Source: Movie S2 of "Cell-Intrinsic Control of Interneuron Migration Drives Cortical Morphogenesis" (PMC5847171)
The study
The authors remove Ccp1, which encodes an enzyme that trims glutamate chains from proteins, from most forebrain GABAergic neurons of mouse embryos (Ccp1 lox/lox crossed with Dlx5-6 Cre-GFP; "CCP1 cKO"), and test what this does to migrating cortical interneurons.

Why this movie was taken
To follow actin in single living interneurons. Ganglionic eminences of E13.5 embryos were electroporated with LifeAct-Ruby, which labels filamentous actin, and explants were cultured on a feeder layer of cortical cells. Brightness is shown with the ImageJ Fire look-up table (dark blue and purple are low; red, yellow and white are high). The supplement lists a wild-type and a CCP1 cKO recording, 1 h each; the methods give one image every 15 s. The first and last frames show different cells, one at a time, so the two clips probably follow each other, wild type probably first; this is not confirmed. No clock or scale bar is visible in those frames.

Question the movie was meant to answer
Where in a migrating interneuron is the actin signal strong, how does it change over time, and does it differ between the two genotypes?

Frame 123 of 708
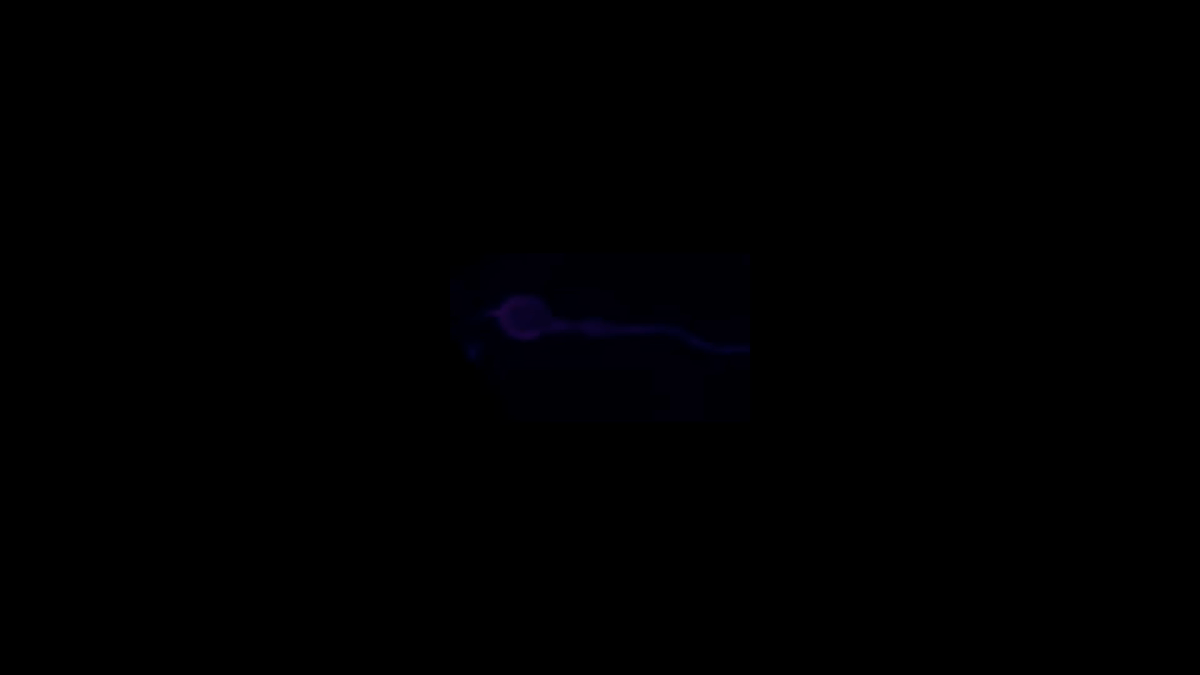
A cortical interneuron migrates in steps: its leading process explores ahead, a swelling carrying the centrosome and Golgi often forms in front of the soma, and the nucleus then jumps toward it. Earlier work shows that microtubules pull the nucleus from the front while myosin II contracts actin at the rear and pushes (PMC7642122). CCP1 trims glutamates from proteins, including tubulin and the myosin light chain kinase MLCK, so losing it could disturb either force. LifeAct-Ruby tests the actin side by reporting where filaments gather and when.

This cell, named as wild type by the title card before the clip, is polarised and looks to be between nuclear jumps, though one frame cannot show motion. Its rounded soma sends out one long, thin process, presumably the leading process, and a short spike at the opposite pole, presumably the trailing process. F-actin forms a cortical shell around a dimmer interior, probably occupied mostly by the nucleus, and the shell is somewhat stronger at the rear and along one flank than at the front. A slight widening of the process just ahead of the soma may be the swelling, but no organelle marker confirms it. The rear shows no intense actin cup yet; the whole image is dim, so only relative differences within the cell are safe to read.

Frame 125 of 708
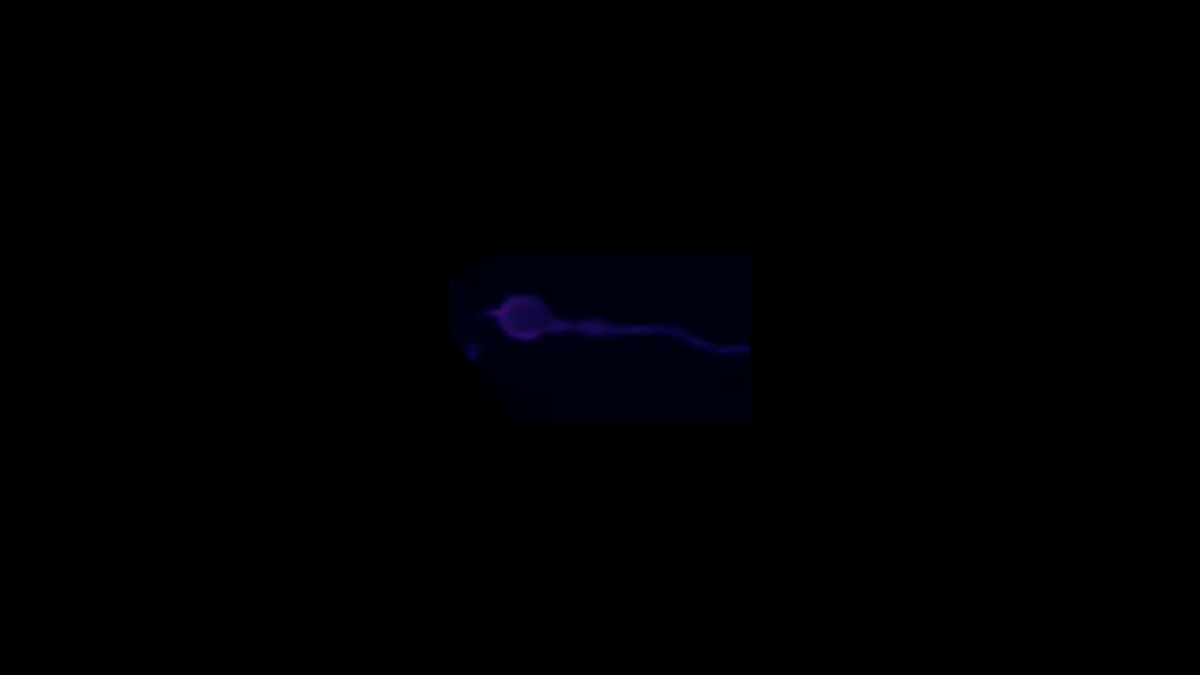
The interneuron has not visibly changed: soma outline, trailing spike and leading process all keep their shape and position, so the nucleus has not moved. The LifeAct-Ruby signal rises in every part of the cell, and the empty background rises with it. That is almost certainly the movie fading in, not actin assembly, which would be local and leave the background alone. The dimness noted earlier was therefore probably part of this fade and says nothing about how much F-actin the cell holds.

The pattern described before still holds. Cortical F-actin is strongest at the rear, around the base of the trailing spike, and along one flank, and weaker where the soma faces the leading process. The widening in that process is now easier to see, set off from the soma by a narrower neck. This fits a swelling ahead of a waiting nucleus, though its contents remain unlabelled.

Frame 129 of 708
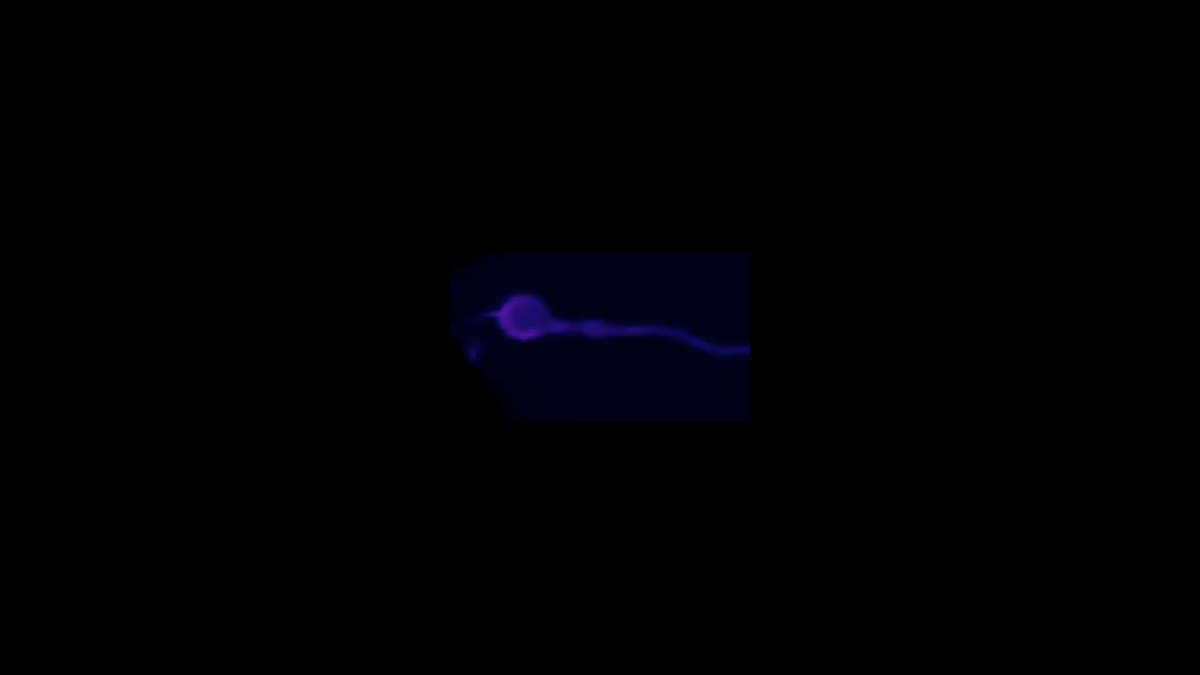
The interneuron is still holding its position: soma, trailing spike, neck and swelling stay where they were, so the nucleus has not moved over these few frames. At 15 s per image this would cover about a minute at most, too short to call a stall, since in other studies interneuron nuclei rest for minutes between jumps. The LifeAct-Ruby signal rises again together with the empty background, so the fade-in continues and the gain is not evidence of actin assembly.

Within the soma, the cortical F-actin now reads more clearly as a broad crescent around the rear half, from the base of the trailing spike along one flank, while the side toward the leading process stays dimmer. A rear-biased cortex like this is where myosin II could squeeze the nucleus forward, but neither myosin nor contraction is visible here. F-actin also continues through the swelling and thins out along the distal leading process.

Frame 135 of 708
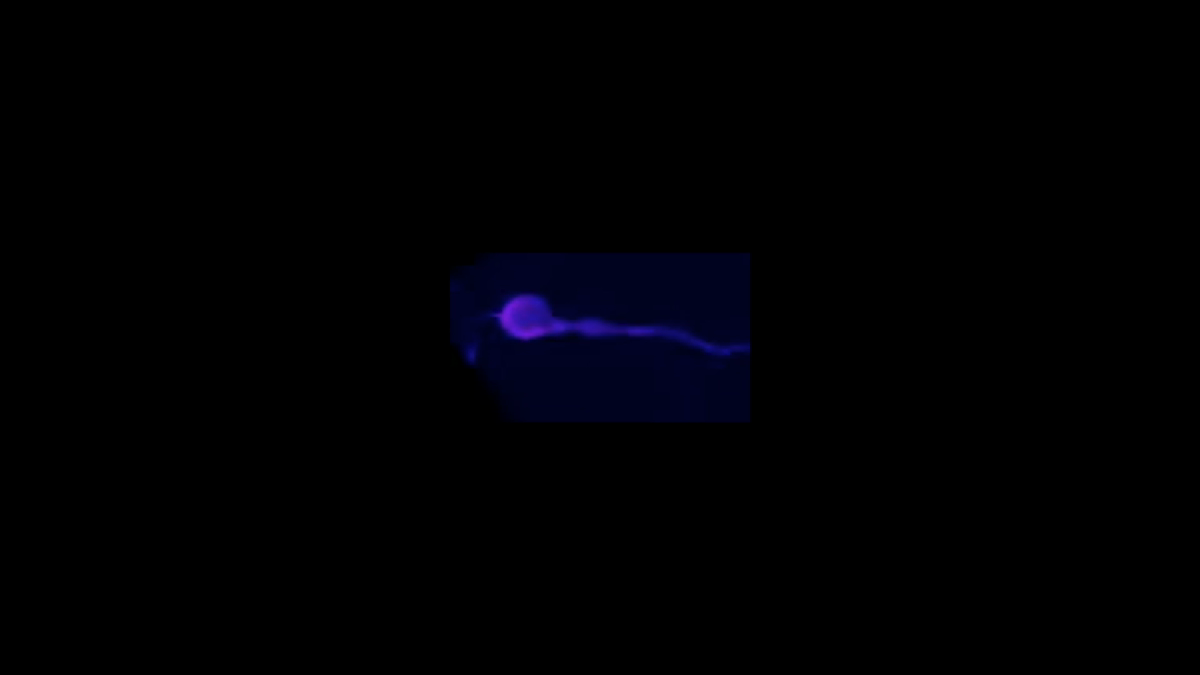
The interneuron may be starting to creep forward. Its soma shifts slightly toward the leading process, by only a few percent of its own diameter, while the swelling stays put or slips back a little, so the neck between them shortens. If real, this is nucleus and swelling drawing together, not drift of the whole cell, which would carry both the same way. The step is close to the limit of what can be measured and is far from a nuclear jump; the soma remains round.

LifeAct-Ruby brightens again along with the background, so the fade-in still explains most of the gain. F-actin remains strongest in the rear cortex and along the flank that runs into the leading process. In that process, the signal looks more uneven, with stronger patches at the neck, in the swelling and farther out, while the distal part bends slightly. This suggests local actin or volume redistribution, which LifeAct alone cannot separate.

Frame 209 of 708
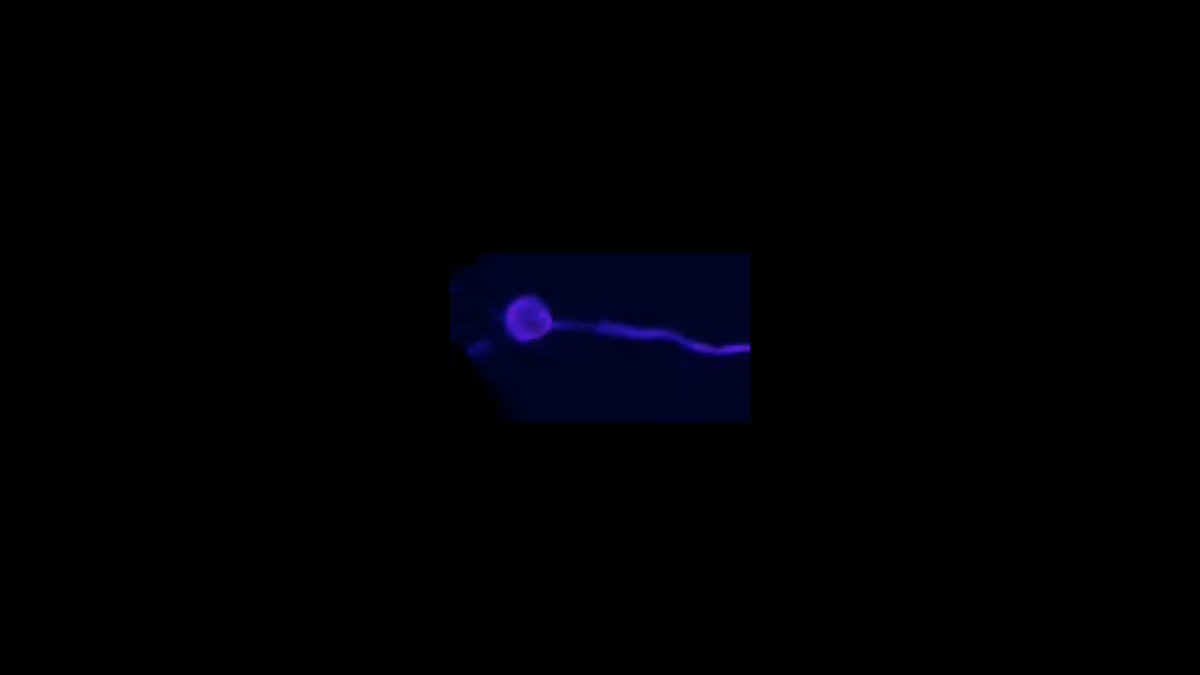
The interneuron has pushed its swelling forward while the nucleus stays behind, the preparatory half of a migration step. At first the soma edges on by somewhat less than a tenth of its diameter and its front bulges into the neck. It then slips back by slightly more, so the earlier approach of nucleus and swelling did not lead to a nuclear jump. As the soma withdraws, the swelling leaves along the leading process by about 0.4 soma diameters, drawing the broad neck into a thin, F-actin-poor strand before flattening into the process itself.

F-actin changes ends just as the swelling sets off. The rear crescent weakens, and the strongest signal moves for a time to the front pole, where the soma meets the neck. In migrating granule neurons, actomyosin gathers at the leading-process side before the nucleus moves (PMC4289176), and a similar front pull could move the swelling here, though myosin is unseen. Much of the switch falls within a single image in which a structure in the feeder layer also dims, so a focus change may contribute. Later the shell becomes more uniform, keeping a small focus where the process leaves, and the distal leading process roughly doubles in signal against a steady background. The trailing spike fades, probably by retraction. No rear cup of F-actin accompanies this phase.

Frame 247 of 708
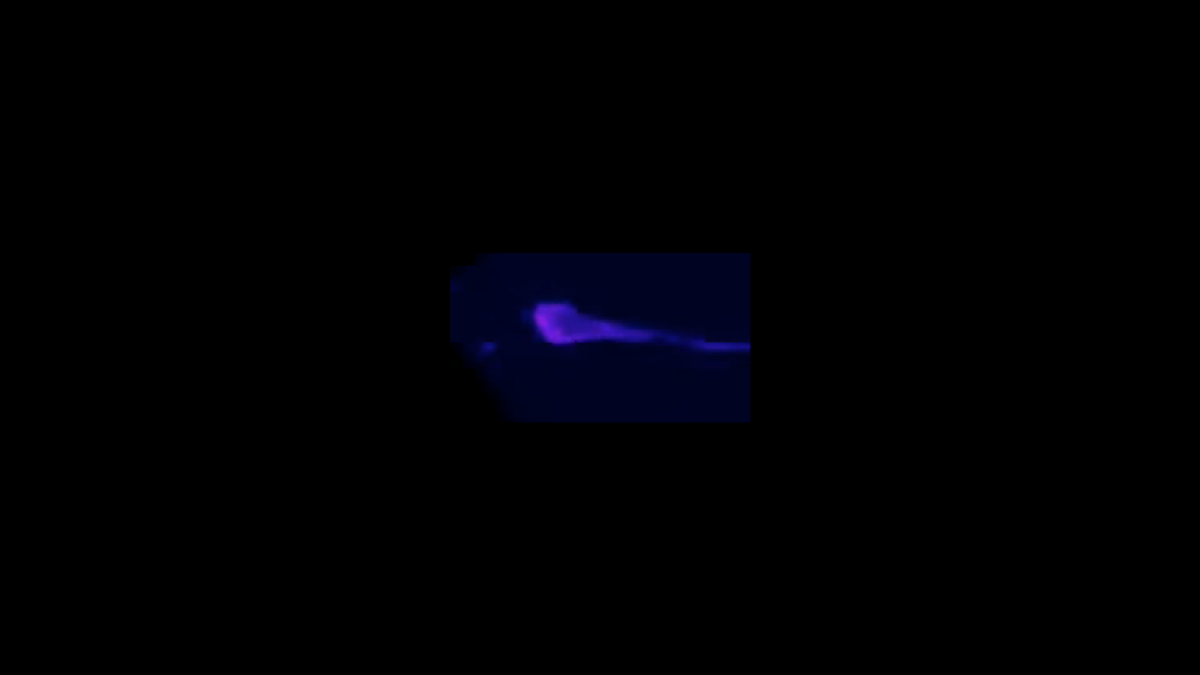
The interneuron now makes its nuclear jump, and F-actin shifts back to the rear as it does. The change begins at the front: a short cone opens where the leading process leaves the round soma and widens until the soma is teardrop-shaped. The rear creeps at first, then speeds up and ends more than half a soma diameter ahead. The soma elongates into a wedge that fills the formerly thin neck and reaches the region of the swelling, as if the nucleus were squeezing into the process, although it is unlabelled.

As the cone widens, LifeAct-Ruby strengthens along the rear and one rear flank while the distal process dims. By the end, the rear edge is blunt and bright, which fits actomyosin contraction pushing the nucleus. The front opening first also leaves room for microtubule pulling. Crowding of cortex in a narrowing rear could add to the brightness, and neither myosin nor force is visible here.

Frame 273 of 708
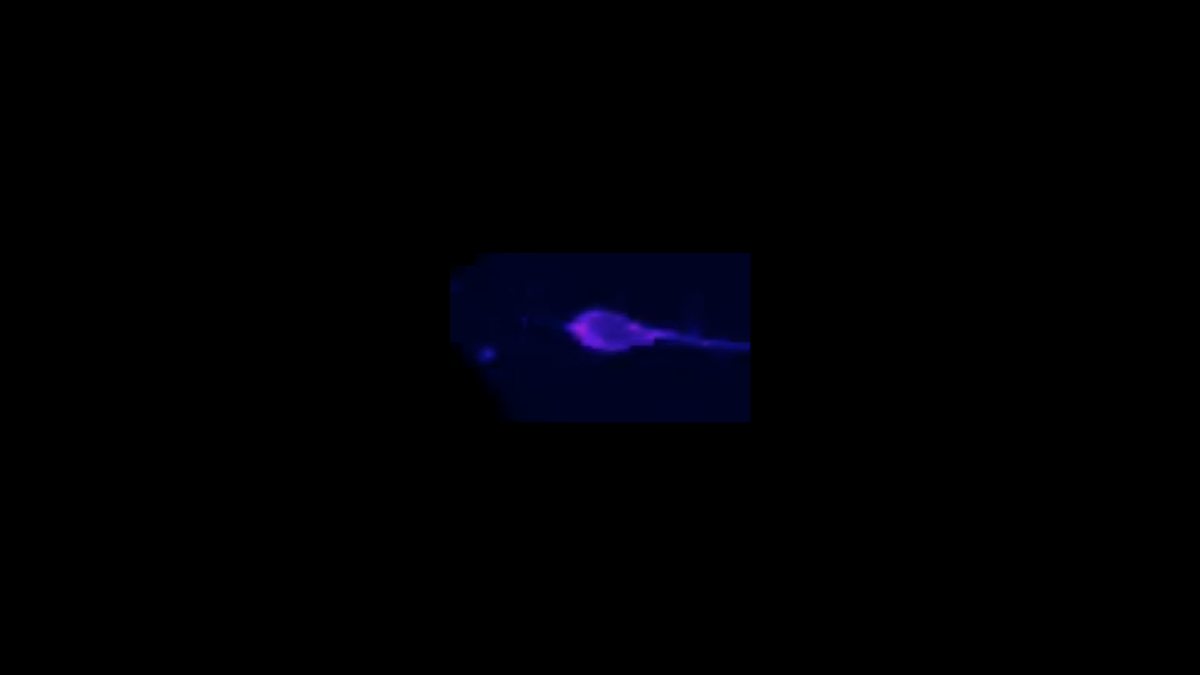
The interneuron continues its nuclear jump at its highest speed, and the cell body now travels as a whole. The rear edge moves forward steadily by nearly a soma width in all, and the thick part of the soma keeps pace with it. Only the thin tip of the cone hardly advances, so the cone shortens as the soma fills it. The wedge thus becomes an oval, and the thin leading process is re-established ahead of it. This is what a nucleus advancing into the opened cone and then rounding up would produce.

F-actin stays strong at the rear throughout, as the blunt edge narrows to a point and a faint remnant stays behind, probably an adhesive tether. This supports sustained rear contraction, though a pull from the front could also drag the rear in. Late in the move, LifeAct-Ruby also gathers where the process leaves the soma, leaving a dimmer interior between two bright poles. A separate focus farther along the process appears, holds its place, then fades, suggesting transient local actin assembly or a passing thickening.

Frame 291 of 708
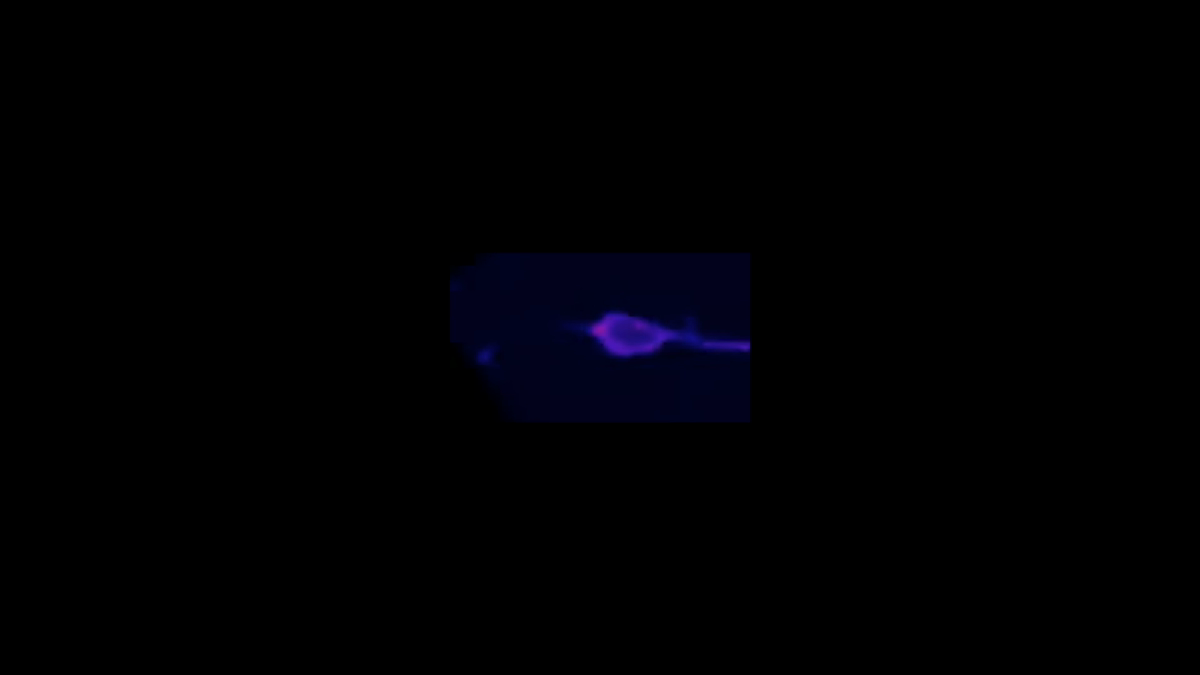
The interneuron keeps gliding forward, by about a third of the soma's length, somewhat slower than before but without stopping. The rear advances more than the front, so the soma still shortens, and a thin trailing process is drawn out behind it. Concentrated F-actin stays at the base of that process, as expected if actomyosin is still pulling in the rear, though myosin is unseen.

The F-actin focus at the soma front barely moves while the cell body slides past it, ending dimmer on the soma's flank. It may therefore mark a cortical site anchored to the feeder cells, not a front pole carried with the nucleus.

Ahead, a short side protrusion on the leading process becomes clearer in place, possibly a nascent branch. The process beyond it brightens by about a third without a matching rise in soma or background, suggesting F-actin assembly or redistribution toward the front while the soma is still moving; thickening or refocusing could contribute.

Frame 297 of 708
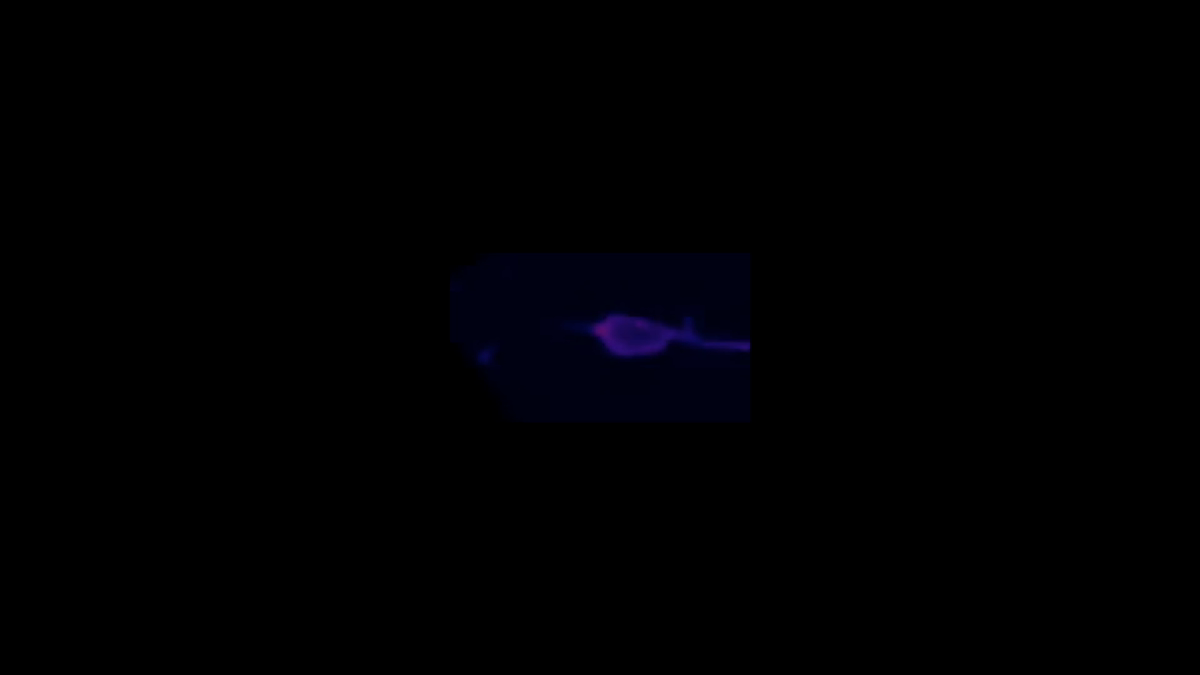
The interneuron brakes: its rear has slowed to a creep, while its front still edges into the leading process. The back of the soma gains only a few percent of the soma's length, and the front shoulder gains about twice as much, so the cell body lengthens slightly. That reverses the rear-led shortening of the previous interval and could be the nucleus or cytoplasm settling forward, although the step is small and the nucleus is unlabelled.

LifeAct-Ruby dims in soma, processes and background together. This is almost certainly the clip fading out, not actin disassembly. In relative terms, F-actin remains strongest at the rear pole, with the flank focus still in place, so the rear enrichment outlasts the fast movement.

The side protrusion becomes sharper despite the fade, so it has probably gained F-actin or come into better focus. This modestly strengthens the reading of a nascent branch, but its fate is not shown here.

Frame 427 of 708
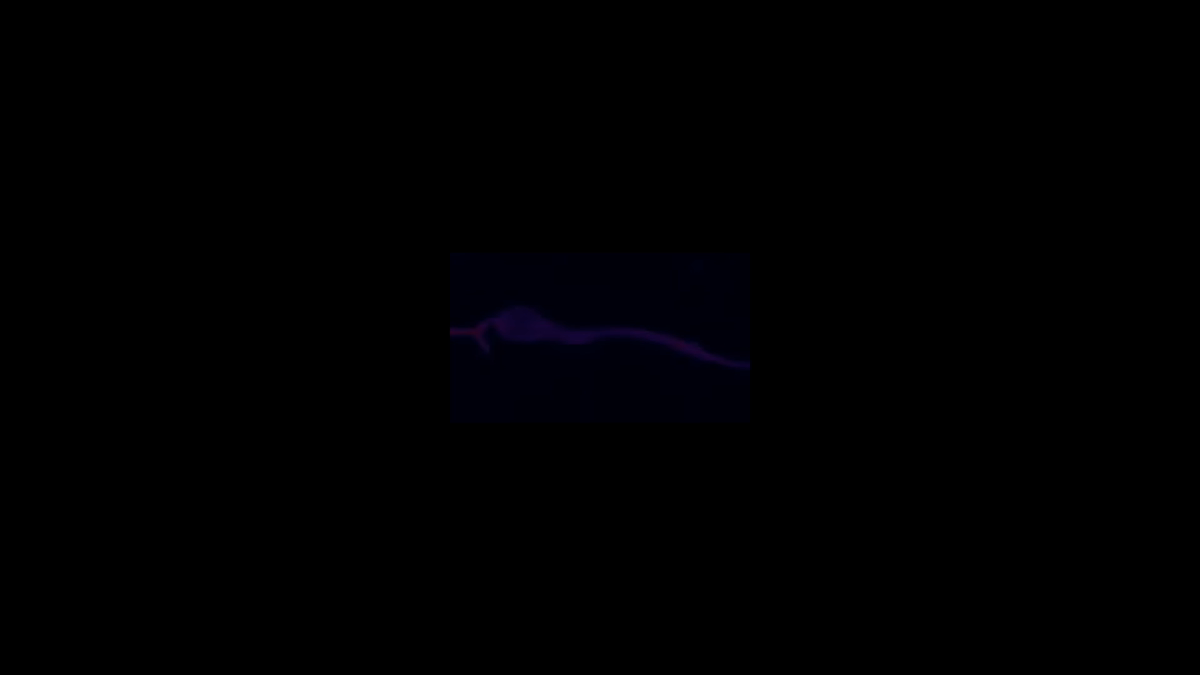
The movie has moved to a different interneuron, named as CCP1 cKO by its title card, so the differences from the last frame are between cells and not events within one. This cell is also polarised. Its soma tapers into a long, thick process with a widening just ahead, probably the leading process and its swelling, which would suit a cell preparing to move its nucleus. A thinner process leaves the opposite pole and appears to fork close to the soma, with one arm joining the cell body and a short spur ending free. Which end leads is a guess until the soma moves, and the spur could belong to a neighbouring cell.

F-actin is strongest in the thin process around its fork and in a distal stretch of the thick process, while the soma is dimmer, with no concentrated rear cup. That contrasts with the first cell during its jump, but a resting cell could look the same. The clip is probably fading in, so absolute brightness cannot be compared between the genotypes here.

